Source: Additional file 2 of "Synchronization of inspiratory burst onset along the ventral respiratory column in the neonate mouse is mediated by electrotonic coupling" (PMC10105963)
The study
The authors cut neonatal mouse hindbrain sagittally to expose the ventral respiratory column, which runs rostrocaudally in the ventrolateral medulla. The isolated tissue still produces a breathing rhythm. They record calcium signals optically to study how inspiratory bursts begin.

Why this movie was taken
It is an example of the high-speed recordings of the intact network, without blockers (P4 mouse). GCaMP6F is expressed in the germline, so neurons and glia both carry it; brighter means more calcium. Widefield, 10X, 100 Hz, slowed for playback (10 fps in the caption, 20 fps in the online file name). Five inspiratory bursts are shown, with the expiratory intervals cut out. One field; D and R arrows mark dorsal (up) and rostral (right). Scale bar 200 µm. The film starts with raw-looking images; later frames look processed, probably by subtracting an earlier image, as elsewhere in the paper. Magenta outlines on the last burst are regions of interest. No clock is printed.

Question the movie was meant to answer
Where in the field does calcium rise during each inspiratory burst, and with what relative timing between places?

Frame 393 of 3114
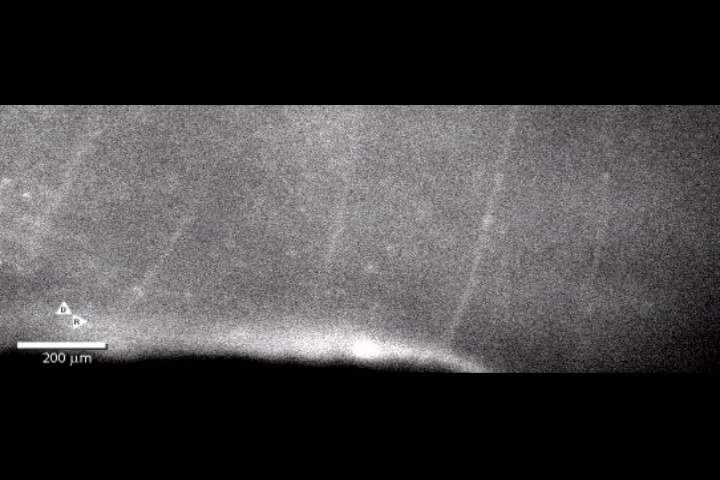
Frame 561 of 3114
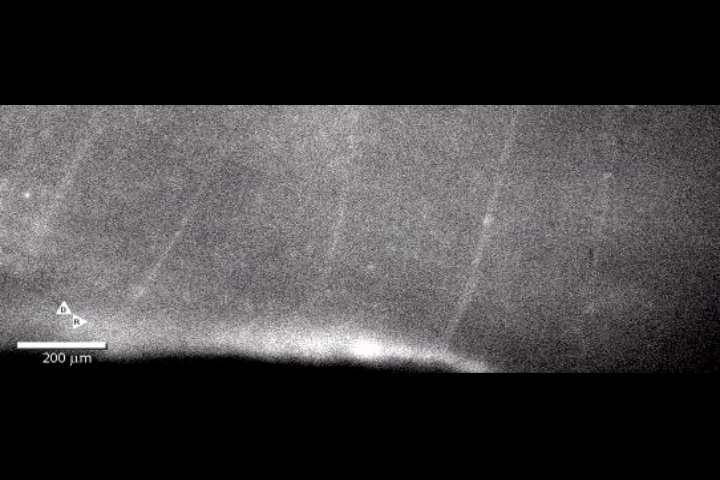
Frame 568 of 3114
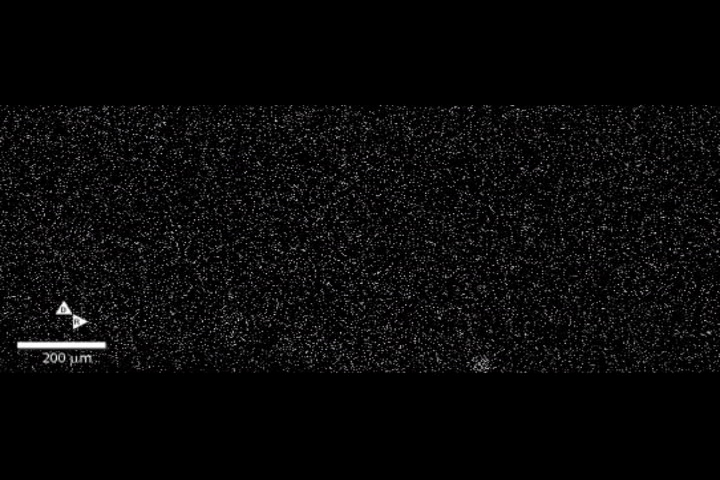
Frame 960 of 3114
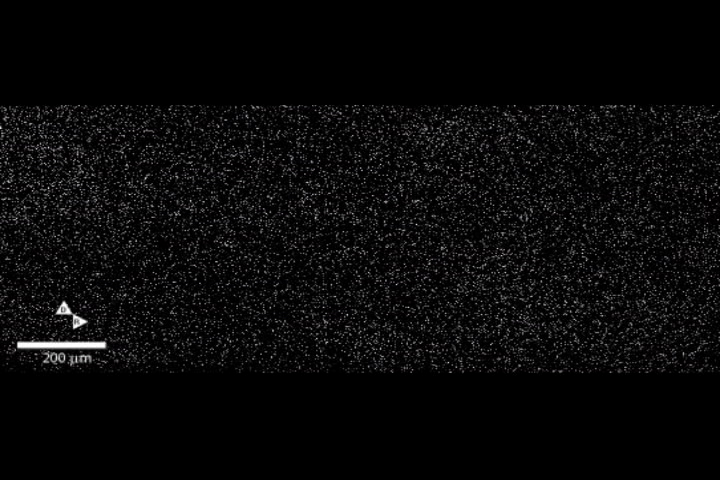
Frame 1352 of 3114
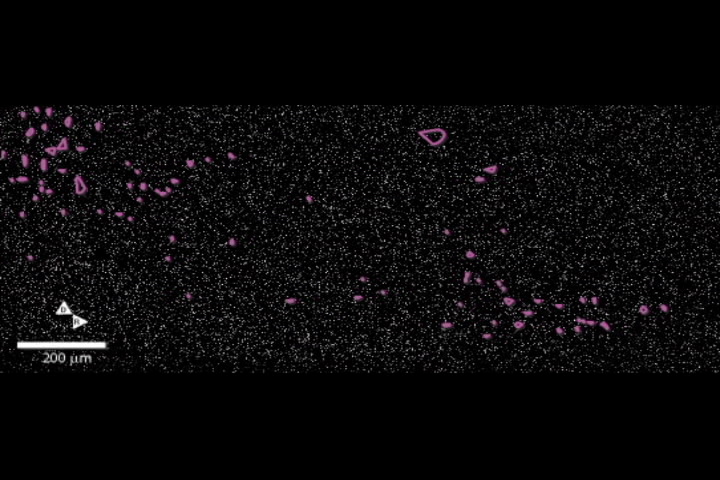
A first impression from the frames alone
The ventral rostral cells recruit fastest and let go first in both bursts. Seen: all zones leave baseline within about one sampled step. In both bursts the ventral rostral zone reaches half its rise first (about 2 frames before the caudodorsal zone in the raw images, 6 and 8 in the two change-image bursts) and softens first; at frame 889 it has broken up while the caudodorsal zone and dorsal patch stay full. Known: in the usual scheme, preBötzinger neurons start the burst and other groups follow. Inference: the rostral group is not a simple late follower. It may be a strongly synchronised, briefly firing population, under early inhibition, or made of cells that handle calcium faster. The lead alone does not make it the initiator.

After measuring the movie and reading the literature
Front breathing cells rise fastest, fade sooner
In one newborn mouse brainstem, cells near the front of the breathing column brighten more steeply than cells further back in each of the two breaths that could be checked, and fade sooner, clearly in one breath and only slightly in the other.

Does the rostral end of the breathing column behave differently from the caudal end within one inspiratory burst? In this single preparation yes, modestly, on two independent bursts. What causes it is untested: there are no spikes, no second preparation and no inhibition block.

The start is shared. In raw images 10% and fixed-level crossings agree within a file frame, and a 2-SD onset shows no rostral lead: 7 of 19 rostral outlines precede the caudodorsal median.

The climb differs. At half-rise 18 of 19 rostral outlines lead the caudodorsal median in the raw burst and 19 of 19 in the last burst, at equal amplitude. The lead is 2.4 file frames in raw images, 3.9 after subtracting local haze, and 6.7 and 8.3 in the change-image displays. Clipping, brightness and haze therefore do not create it.

The release is less secure. Rostral outlines fall through half-peak earlier in 16 of 19 (raw) and 17 of 19 (last burst), but integrated width in the raw burst is equal. The striking rostral sag near frame 2700, with recovery in 14 of 19 outlines, occurs in one burst, and 11 of 36 caudodorsal outlines also recover.

The first change-image burst is almost certainly the raw burst replayed: raw noise returns inverted 798 frames later in 94 of 94 samples, the subtraction lag is about 234, and the caudodorsal shape matches best at 564. The direct positive noise match was not found. "Both change-image bursts" plus the raw one are therefore two bursts, not three.

The authors' animation of the same recording gives more breaths: the rostral mean onset leads in 16 of 16, still 16 of 16 after matching signal-to-noise. Individual cells overlap: 7 of 32 caudal dots precede the rostral median. A low-pass step could convert a steeper rise into an earlier onset, which would fit the simultaneous raw start; I could not test that.

The best reading (about 0.55) is narrower rostral recruitment with a front-loaded burst. Faster rostral calcium handling (about 0.3) remains open; the change in release gap between bursts argues against it. Nothing shows the rostral zone initiates.

The paper already reports that earliest cells are proportionally commonest at pFRG/RTN, while stressing dispersion and synchrony, and its macropatch pairs have no consistent leader. The figures and supplements examined do not compare rise slope or release by region. The inhibited pre-inspiratory parafacial cell is the nearest outside parallel. This is a refinement of a reported bias, not a surprise.

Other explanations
1. Threshold or filter effect in the authors' onset times. Signal-to-noise bias was tested and not supported: SNR is equal (20.0 v 22.1, p=0.59), SNR, dF/F and amplitude do not predict onset within either zone (all p above 0.45), and the zone effect survives in regression (-1.86 steps, SE 0.72); about 0.1. But a low-pass step could turn a steeper rise into an earlier crossing, which would reconcile 16 of 16 with no raw 2-SD lead; not tested; about 0.4.
2. Faster calcium handling, or different depth, neuropil or glial mix rostrally (about 0.3). For: germline GCaMP6f, widefield, mixed cells; VR dF/F is higher (35.3 v 26.1%, p=0.009). Against: haze subtraction increased the gap; the release gap varies between bursts.
3. Change-image display artefact (about 0.05 for the rise, 0.2 for the size of the burst B release gap). The rise order is in raw images, with 0-0.02% saturation; burst B exists only as change-images.
4. VR initiates the burst (about 0.1). For: earlier onset steps. Against: raw onsets coincide and macropatch pairs show no consistent leader.
5. Chance: small for the rise within this preparation; about 0.3 for early release as a regular feature (two bursts).

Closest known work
Nearest: PMC10105963 (source, opened). Same recording and same rostral bias of earliest onset. Left as new: steeper rostral rise with equal starts (two bursts), and earlier rostral release, clear in one burst; also that the rostral mean leads in 16 of 16 animated breaths of this recording, which is contained in their animation but not stated.
PMC4492506 (opened, passages): neonatal rat pFRG pre-inspiratory neurons fire before and after inspiration and are typically inhibited during it. Same region and an in-burst dip; differs because no clear pre-inspiratory lead is seen here, and the dip appears in one burst without a test of inhibition.
PMC5310385 (opened, passages): review of separate preBotC, PiCo and parafacial oscillators; no regional burst-shape comparison in the passages read.
PMC6129845 (not opened, abstract): activation order within preBotC varies by cycle; no rostral comparison in the abstract.
PMC8861066 (not opened, abstract): early and late preBotC cell types 100-300 ms apart, preBotC only.
Older pFRG imaging work is not well covered by this search tool, so absence from print is weakly tested.

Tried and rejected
No repeated neighbouring samples; the one large jump is the raw-to-change-image switch. Saturation rejected. Amplitude as cause of the t50 order: equal between zones; within CD no relation (rho 0.14, p=0.43); within VR bigger signals are later (rho 0.53, p=0.02), the wrong direction. Widefield haze: subtraction enlarged the lead. Signal-to-noise bias in the animation: matched and regressed, not supported. Burst A as a separate burst: rejected on noise and shape. Dark phases after bursts (from about 1015 and 2823) are lagged subtraction, not inhibition.
Results against my reading: no positive noise match at 564; equal raw width; no VR lead at raw 2-SD onset, 7 of 19; CD rebounds in 11 of 36; 7 of 32 caudal dots precede the VR median; weak release gap in burst A.

